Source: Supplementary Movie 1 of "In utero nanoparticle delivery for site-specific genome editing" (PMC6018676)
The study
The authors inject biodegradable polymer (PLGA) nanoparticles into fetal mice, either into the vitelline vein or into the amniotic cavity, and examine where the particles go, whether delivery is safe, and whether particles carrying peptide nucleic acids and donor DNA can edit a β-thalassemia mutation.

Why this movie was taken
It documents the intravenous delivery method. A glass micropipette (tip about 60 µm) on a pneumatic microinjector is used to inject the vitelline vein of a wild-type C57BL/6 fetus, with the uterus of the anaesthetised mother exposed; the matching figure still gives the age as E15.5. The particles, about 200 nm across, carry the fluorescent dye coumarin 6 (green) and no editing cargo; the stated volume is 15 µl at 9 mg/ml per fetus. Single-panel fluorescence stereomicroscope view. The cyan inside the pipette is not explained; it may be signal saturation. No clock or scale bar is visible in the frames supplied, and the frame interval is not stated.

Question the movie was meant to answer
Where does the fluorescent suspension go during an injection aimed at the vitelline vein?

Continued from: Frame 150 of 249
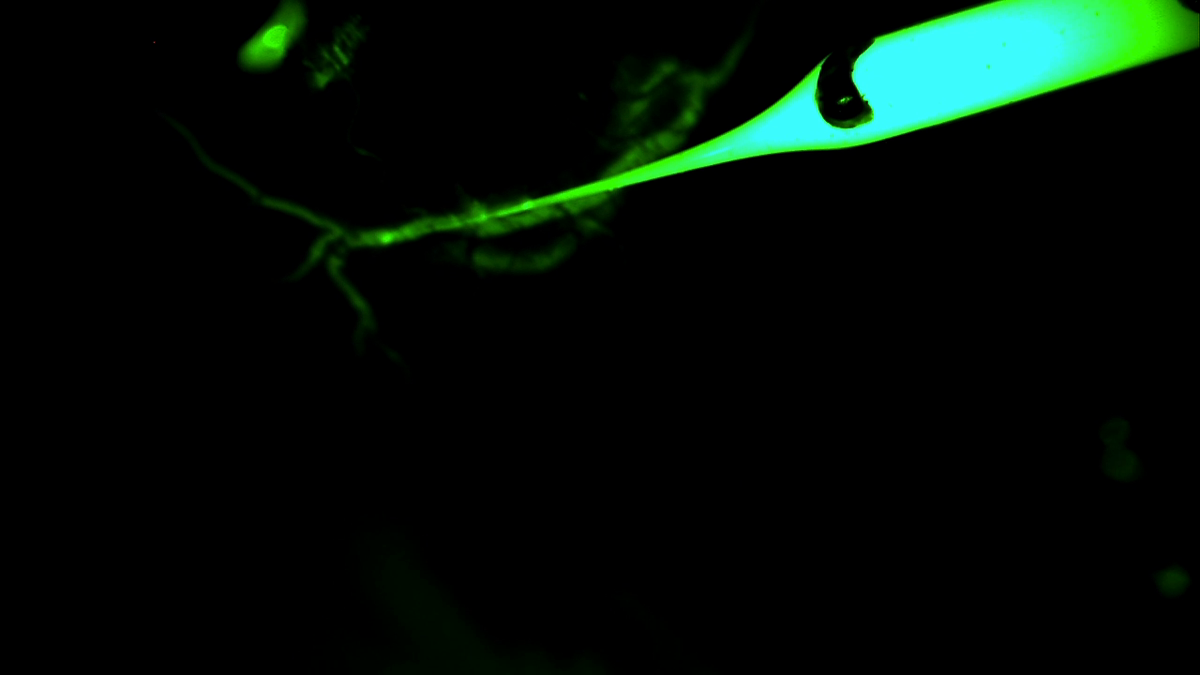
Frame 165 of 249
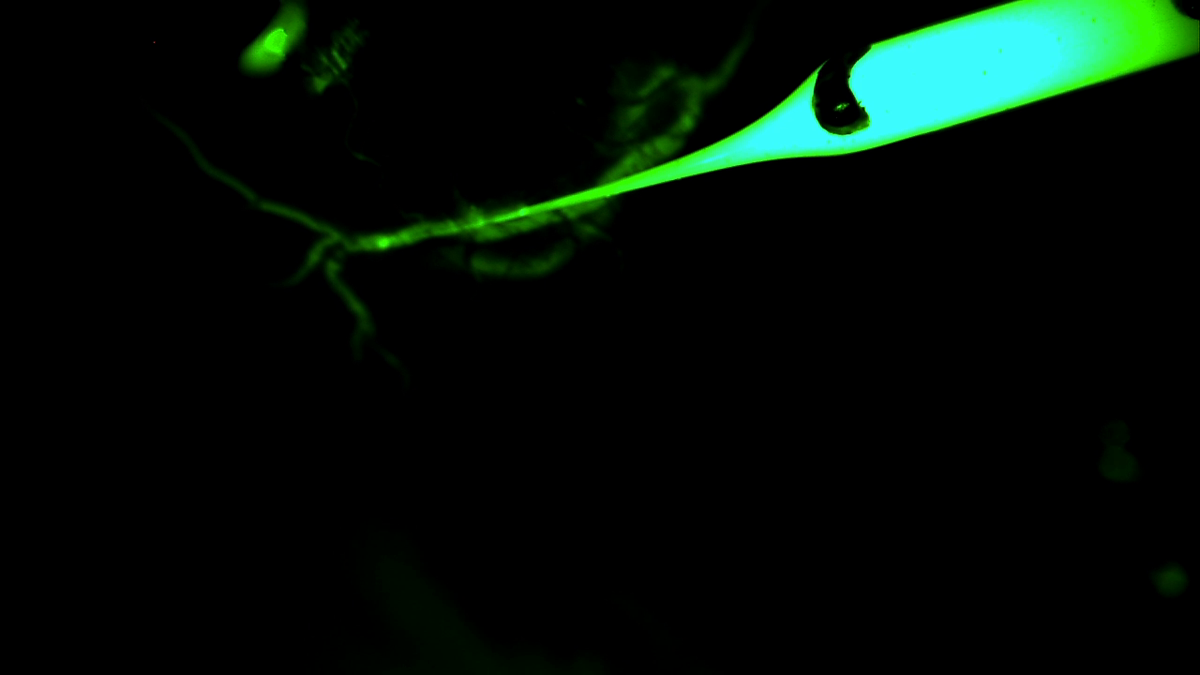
The injected vessels start to take up suspension again, slowly and at several ends, so the near-standstill seen since frame 123 is giving way. Once the movement of the fork is allowed for, the faint end of the longest branch reaches farther and brightens, and the branch on the opposite side of the fork gains a faint new terminal segment. A fine side strand beside the shank and a thin thread near the distant bright patches also become just visible. The trunk's compact spot stays where it was, and no coumarin 6 pools outside the vessels.

Gains at several branch ends at once, in vessels already outlined, are unlikely to come from tilt or stretch of one patch of membrane. They fit a small, steady pressure pushing particles into narrow tributaries where blood is moving little, so the pipette is probably still delivering very slowly. Nothing washes out, which suggests that blood here is sluggish or that lost particles are being replaced.

The fork again follows the small movement of the glass. Passage into the fetus remains unshown.

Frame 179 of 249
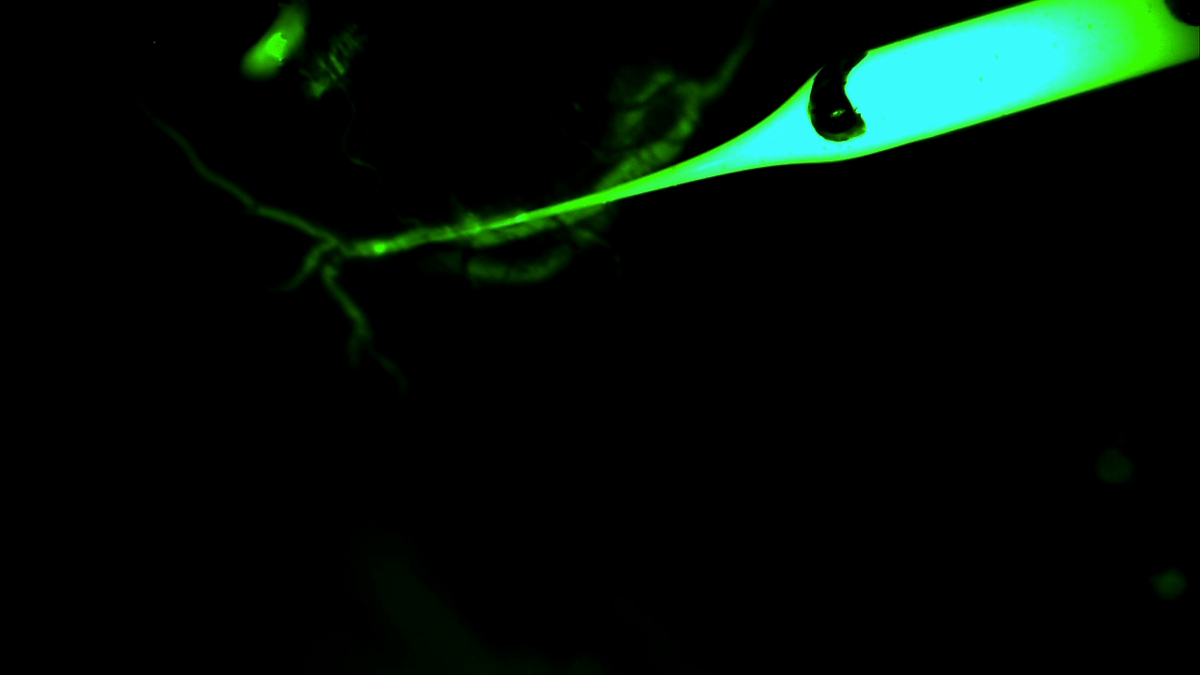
The injected vessels go on filling slowly, in more than one branch. The faint end of the longest branch reaches slightly farther even though the fork and the branch's middle kink have shifted with the glass in a different direction, so simple displacement does not explain the gain. The terminal segment on the opposite side of the fork also brightens, and the fine strand beside the shank and the thin thread near the distant bright patches become easier to follow. Local tilt or stretch of the membrane could still contribute.

This slow advance at several ends fits a little pressure pushing particles into narrow, nearly stagnant tributaries, although spread through still blood could add to it. The compact spot persists before the fork, nothing clears, and no coumarin 6 pools outside. Passage into the fetus remains unshown.

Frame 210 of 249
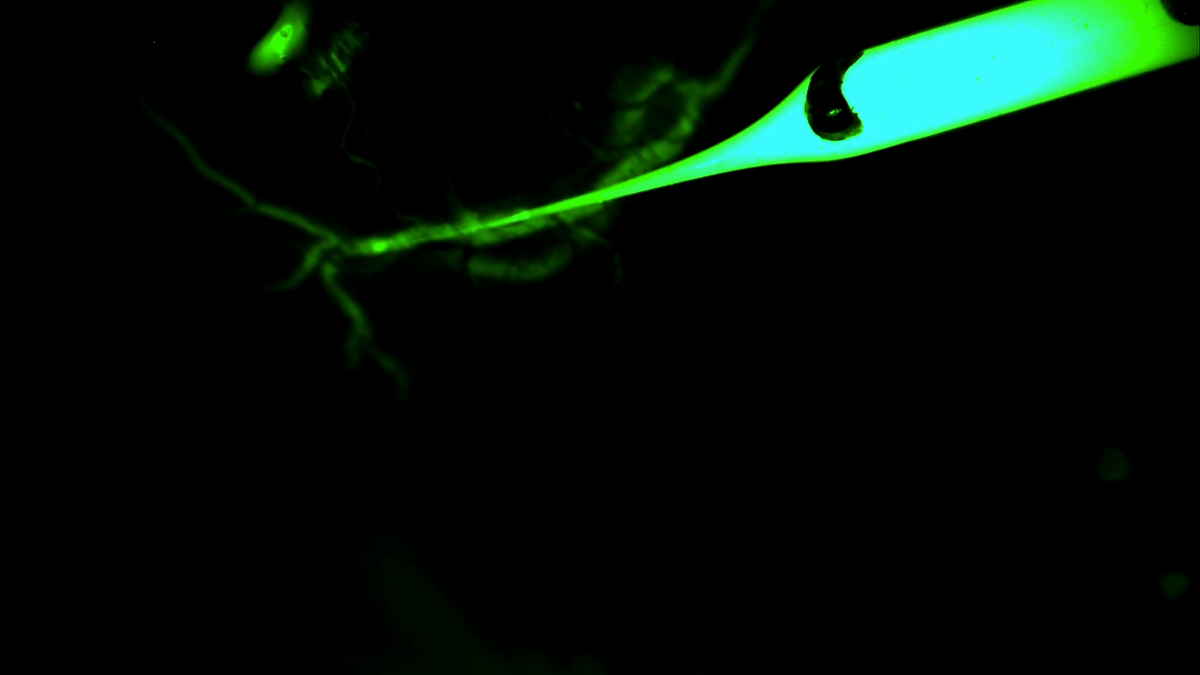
The suspension is still seeping outward through the labelled vessels, and a little faster than before. The fork branch opposite the longest one gains most: its terminal segment fills gradually, becoming about three times brighter and broader and reaching slightly farther. The longest branch also brightens at its end, a short neighbouring branch lengthens a little, and a fine side strand beside the shank becomes easier to follow. Near the end of the interval a dim band begins to show along the trunk just behind the fork. The trunk and the compact spot stay in nearly the same place, so bulk displacement does not explain these gains, although local focus could contribute.

Slow filling at several ends fits a small pressure pushing particles into narrow tributaries where blood is nearly stagnant. The slow pace and the lack of washout suggest that neither brisk injection nor strong venous flow dominates here. Coumarin 6 forms no large pool outside the vessels, so the walls mostly appear to contain it at this resolution; the dim band could be another vessel filling or the start of a slight leak. Passage toward the fetus remains unshown.

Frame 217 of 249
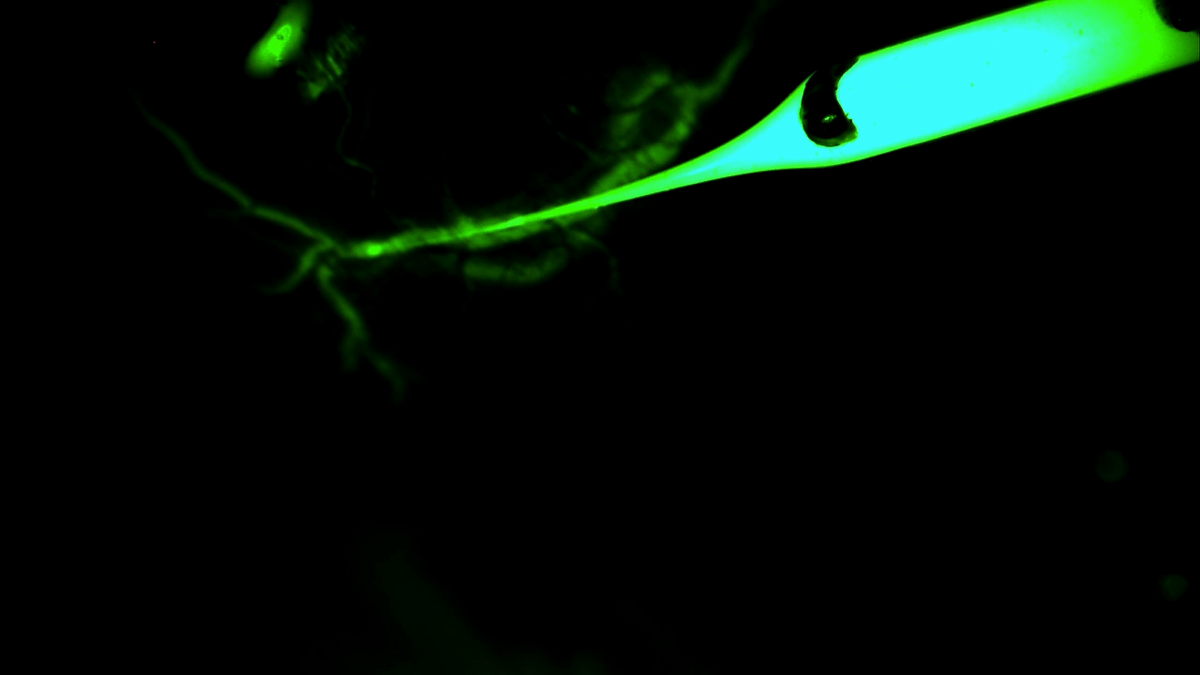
The labelled vessels are filling faster, not pausing. In these few frames the labelled area grows by about 7%, roughly twice the pace of the preceding stretch. The opposite fork branch brightens along its length, the dim band along the trunk behind the fork becomes clearer, and a faint strand starts to show alongside the longest branch. These gains remain after the small shift of the fork is allowed for. Pressure at the tip is therefore probably rising, or a resistance has given way, although nothing in the barrel reports flow yet. A soft edge around the trunk could also be scattered light or slight seepage outside the wall.

The pipette makes a small, late shift, and the trunk, compact spot and fork move in a similar direction, while the distant weak patches barely move. The vessel thus remains mechanically coupled to the glass, as expected if the tip is lodged in it, although dragging of the membrane is not excluded. Passage into the fetus remains unshown.

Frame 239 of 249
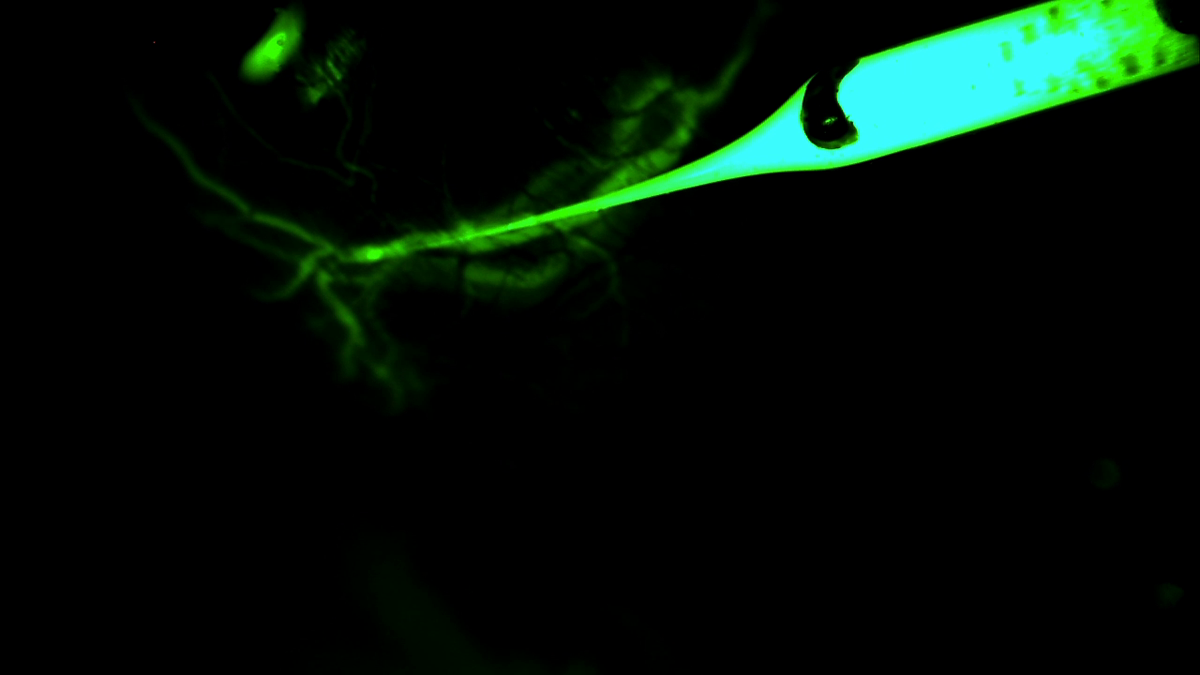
The vitelline tree fills at an increasing pace, now into much finer vessels. The labelled area grows by about half over the interval. The side strand beside the shank lengthens and forks from about frame 228, and by frames 235-239 coumarin 6 faintly outlines a delicate mesh around it. Thin strands run near the longest branch and join the thread near the distant bright patches. The opposite fork branch broadens into a fuzzy end, and the band along the trunk becomes broad and soft. The distant weak patches do not brighten, which argues against an exposure change.

Bulk outflow becomes visible late. From frame 233 the rear of the loaded barrel, until then quite still, turns mottled, and the mottles stream toward the tip. Filling had sped up well before this, so the column's visible surge adds to a rise in delivery already under way. The bubble-like inclusion nearer the tip stays put although the column is moving, so it is stuck to the glass.

Pressure is probably forcing particles backward into small tributaries and perhaps yolk-sac capillaries. The fuzzy end and soft band could be unresolved capillaries, deeper vessels or slight leakage. Passage into the fetus remains unshown.

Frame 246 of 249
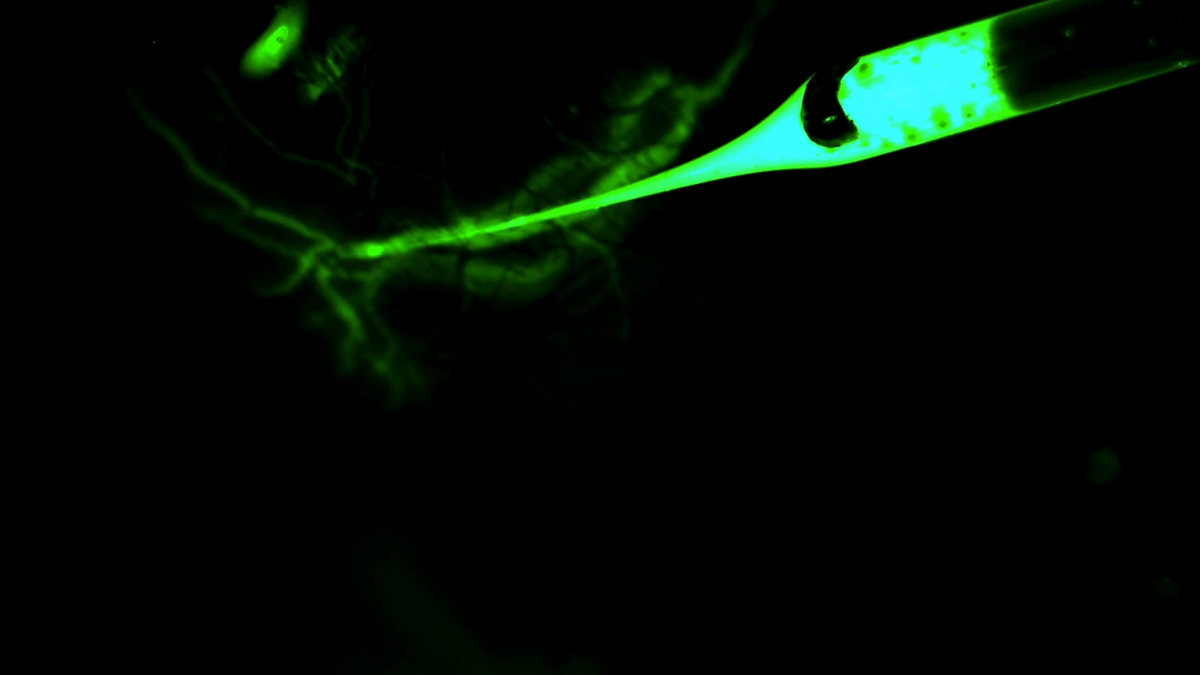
The fetal vessels are now receiving bulk suspension: the rear meniscus of the loaded column moves steadily toward the tip while the glass barely moves, by a little over a quarter of the barrel's width per frame, leaving an almost clear barrel behind it. The mottles travel forward with the column and are probably bubbles or clumps in the suspension.

The labelled tree keeps filling at the same time, most clearly in its finest parts. The mesh beside the shank more than doubles its faint signal, the thin strands near the distant bright patches brighten, and the soft band along the trunk and the opposite fork branch brighten too; overall the labelled area grows by about a tenth. The volume leaving the barrel still looks several times larger than this local gain. Much of it is therefore probably being carried off and diluted by blood, perhaps along the vein toward the fetus. An unseen leak, or filling outside the focal plane, remains possible, and the soft band itself could be some suspension outside the vessels. Arrival in the fetus is still not shown.

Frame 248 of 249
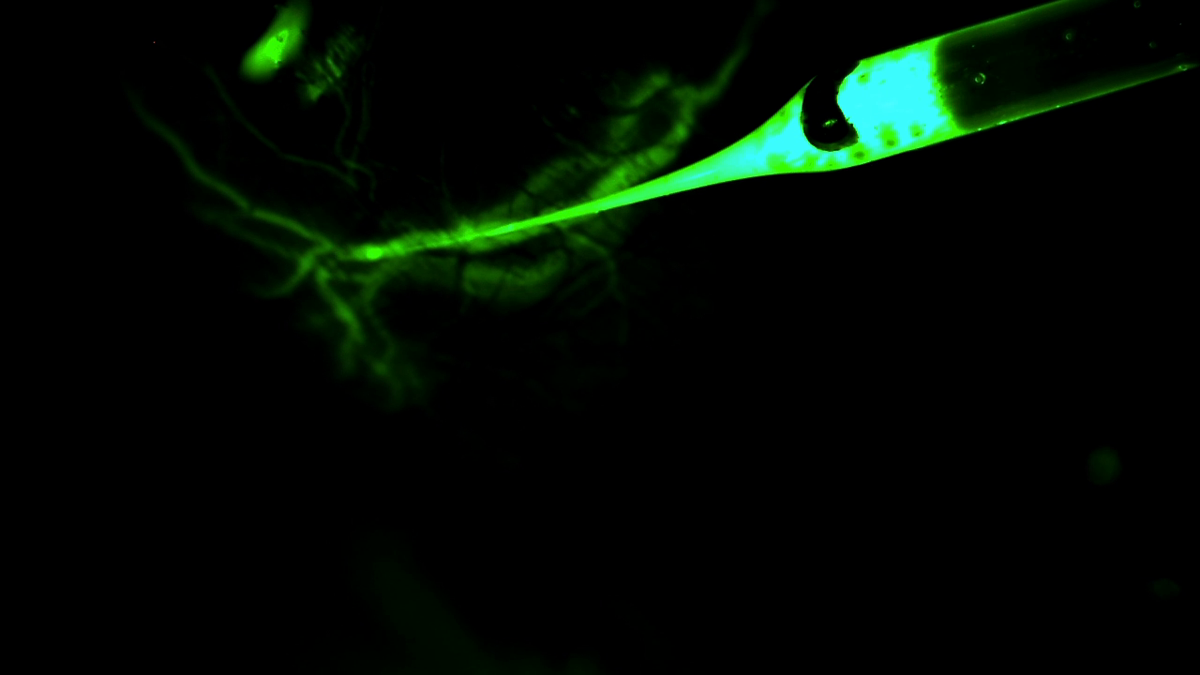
The vessels are still accepting suspension at a steady rate and still filling a little. The rear meniscus advances by nearly equal steps in each frame, and mottles move past the stuck bubble into the taper, so suspension is flowing forward through the pipette. The mesh, the thin strands and the opposite fork branch each brighten slightly, and the labelled area grows by a few per cent in two frames, with no large new pool around the tip.

The wide barrel empties a volume that, judged from the relative widths, is many times this gain and would fill a branch longer than the whole field of view. The visible tree therefore cannot be storing most of it. Most is probably being carried off along the vein, as expected if vitelline blood is still flowing toward the fetus. This strengthens my frame 246 reading, although saturated signal could hide some brightening near the tip, and a diffuse or out-of-focus leak remains possible. Arrival in the fetal liver or general circulation is still not shown.

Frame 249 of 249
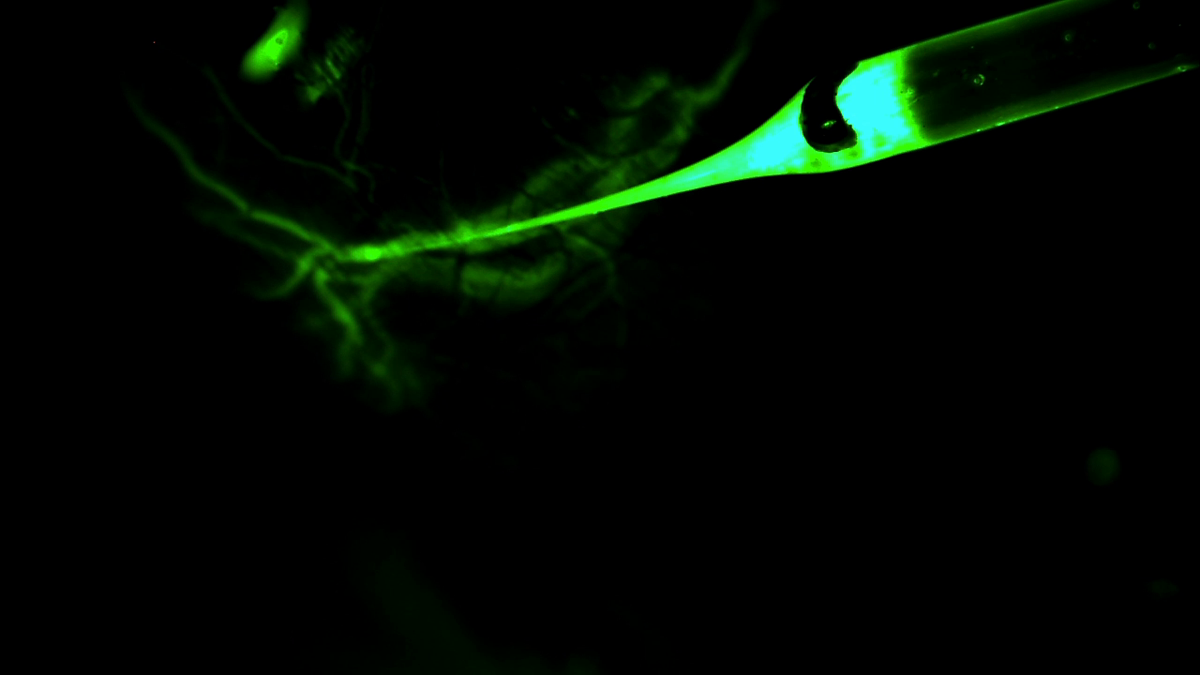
The vessels are still accepting suspension when the movie ends. The rear meniscus takes another step toward the taper, at least as large as recent ones, and the mottles move past the stuck bubble, so injection is not complete. The branches beyond the tip and the mesh brighten a little further, and no large pool of coumarin 6 forms around the tip.

The track beside the shank, by contrast, dims clearly, and so does part of the shank itself. Because the glass dims too, less concentrated or mottled suspension reaching the shank, or less light scattered from it, is a likelier cause than blood washing through the track, but one frame cannot settle this.

Together, the movie shows suspension entering a branching, vessel-bounded network, probably including yolk-sac tributaries filled backward by injection pressure. The late mismatch between the volume leaving the pipette and the smaller local gain suggests that much of it is carried away in blood, although a diffuse or out-of-focus leak is not excluded. The movie therefore supports intravascular delivery, but does not show arrival in the fetal liver, uptake by cells or safety.

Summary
Vitelline veins collect blood from the yolk-sac capillary plexus and carry it into the fetus. From other work, particles placed in one should reach the fetal liver first (PMC10245746) and then the general circulation (PMC13142468). No clock is shown, so times are frame numbers. Through frame 103 only a short segment beyond the shank and a weak track beside it were labelled; they brightened until about frame 50 and then partly faded, so early entry is possible but unproven. The pipette drew back slightly from frame 104, and between frames 105 and 107 coumarin 6 abruptly outlined branches beyond the tip; by frame 116 a connected tree was labelled. Filling nearly stalled until about frame 148, then crept into several branch ends and sped up from about frame 210. Finer strands and a faint mesh filled from about frame 228. Bulk flow in the barrel became visible from frame 233 and the column was emptying steadily by frames 240-249, while the labelled tree continued to grow. Injection pressure probably pushed particles backward into yolk-sac tributaries, while much of the late bolus was probably carried off and diluted by blood. Injection was unfinished at the end.

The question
The movie answers partly. The suspension enters a connected, branching network around and beyond the tip, as expected for yolk-sac vessels. This is absent at frame 80, appears at frames 105-107, is clear at frames 116 and 150, and includes finer vessels by frame 249. The pattern differs from the study's intra-amniotic injection movie, where the suspension spreads as a rounded pool around the tip. Gross leakage is therefore unlikely, but soft, widening signal along the trunk and at one branch end after frame 210 could hide a local leak. Frames 240-249 show outflow well beyond the local gain, which suggests removal by blood but does not trace its path. Another movie of the study, taken 3 hours after vitelline injection, shows particles moving in an extraembryonic vein and artery, so particles can circulate after this procedure. Vein and artery cannot be distinguished here by fluorescence alone, and arrival in the fetus, organ distribution and cell uptake are not shown.

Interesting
1. Label advances outward into narrowing branches (frames 105-249). If these are veins, injection temporarily reverses flow and may expose the yolk sac to particles. I am moderately confident; an artery would look similar. Brightfield imaging with labelled red cells, plus later yolk-sac particle counts, would test this.

2. Late outflow greatly exceeds visible filling (frames 240-249), even though filling continues. Blood may clear most of the bolus quickly. I am moderately confident, since a hidden leak or saturation could contribute. Simultaneous imaging of the injection site and fetal liver, with fluorescence measured in amniotic and yolk-sac fluid, would separate these.

3. Fine dark lines cross the labelled side vessel and trunk, visible by frame 165 and clear at frame 249. They could be unlabelled, blood-filled vessels lying above, with haemoglobin absorbing light; the amniotic injection movie shows dark vessels standing out in this way against labelled fluid. This would suggest separate vascular territories or incomplete mixing, or, where the signal is broad and soft, suspension lying beneath those vessels. My confidence is low to moderate, since membrane folds would look similar. Confocal imaging with an endothelial label could decide.

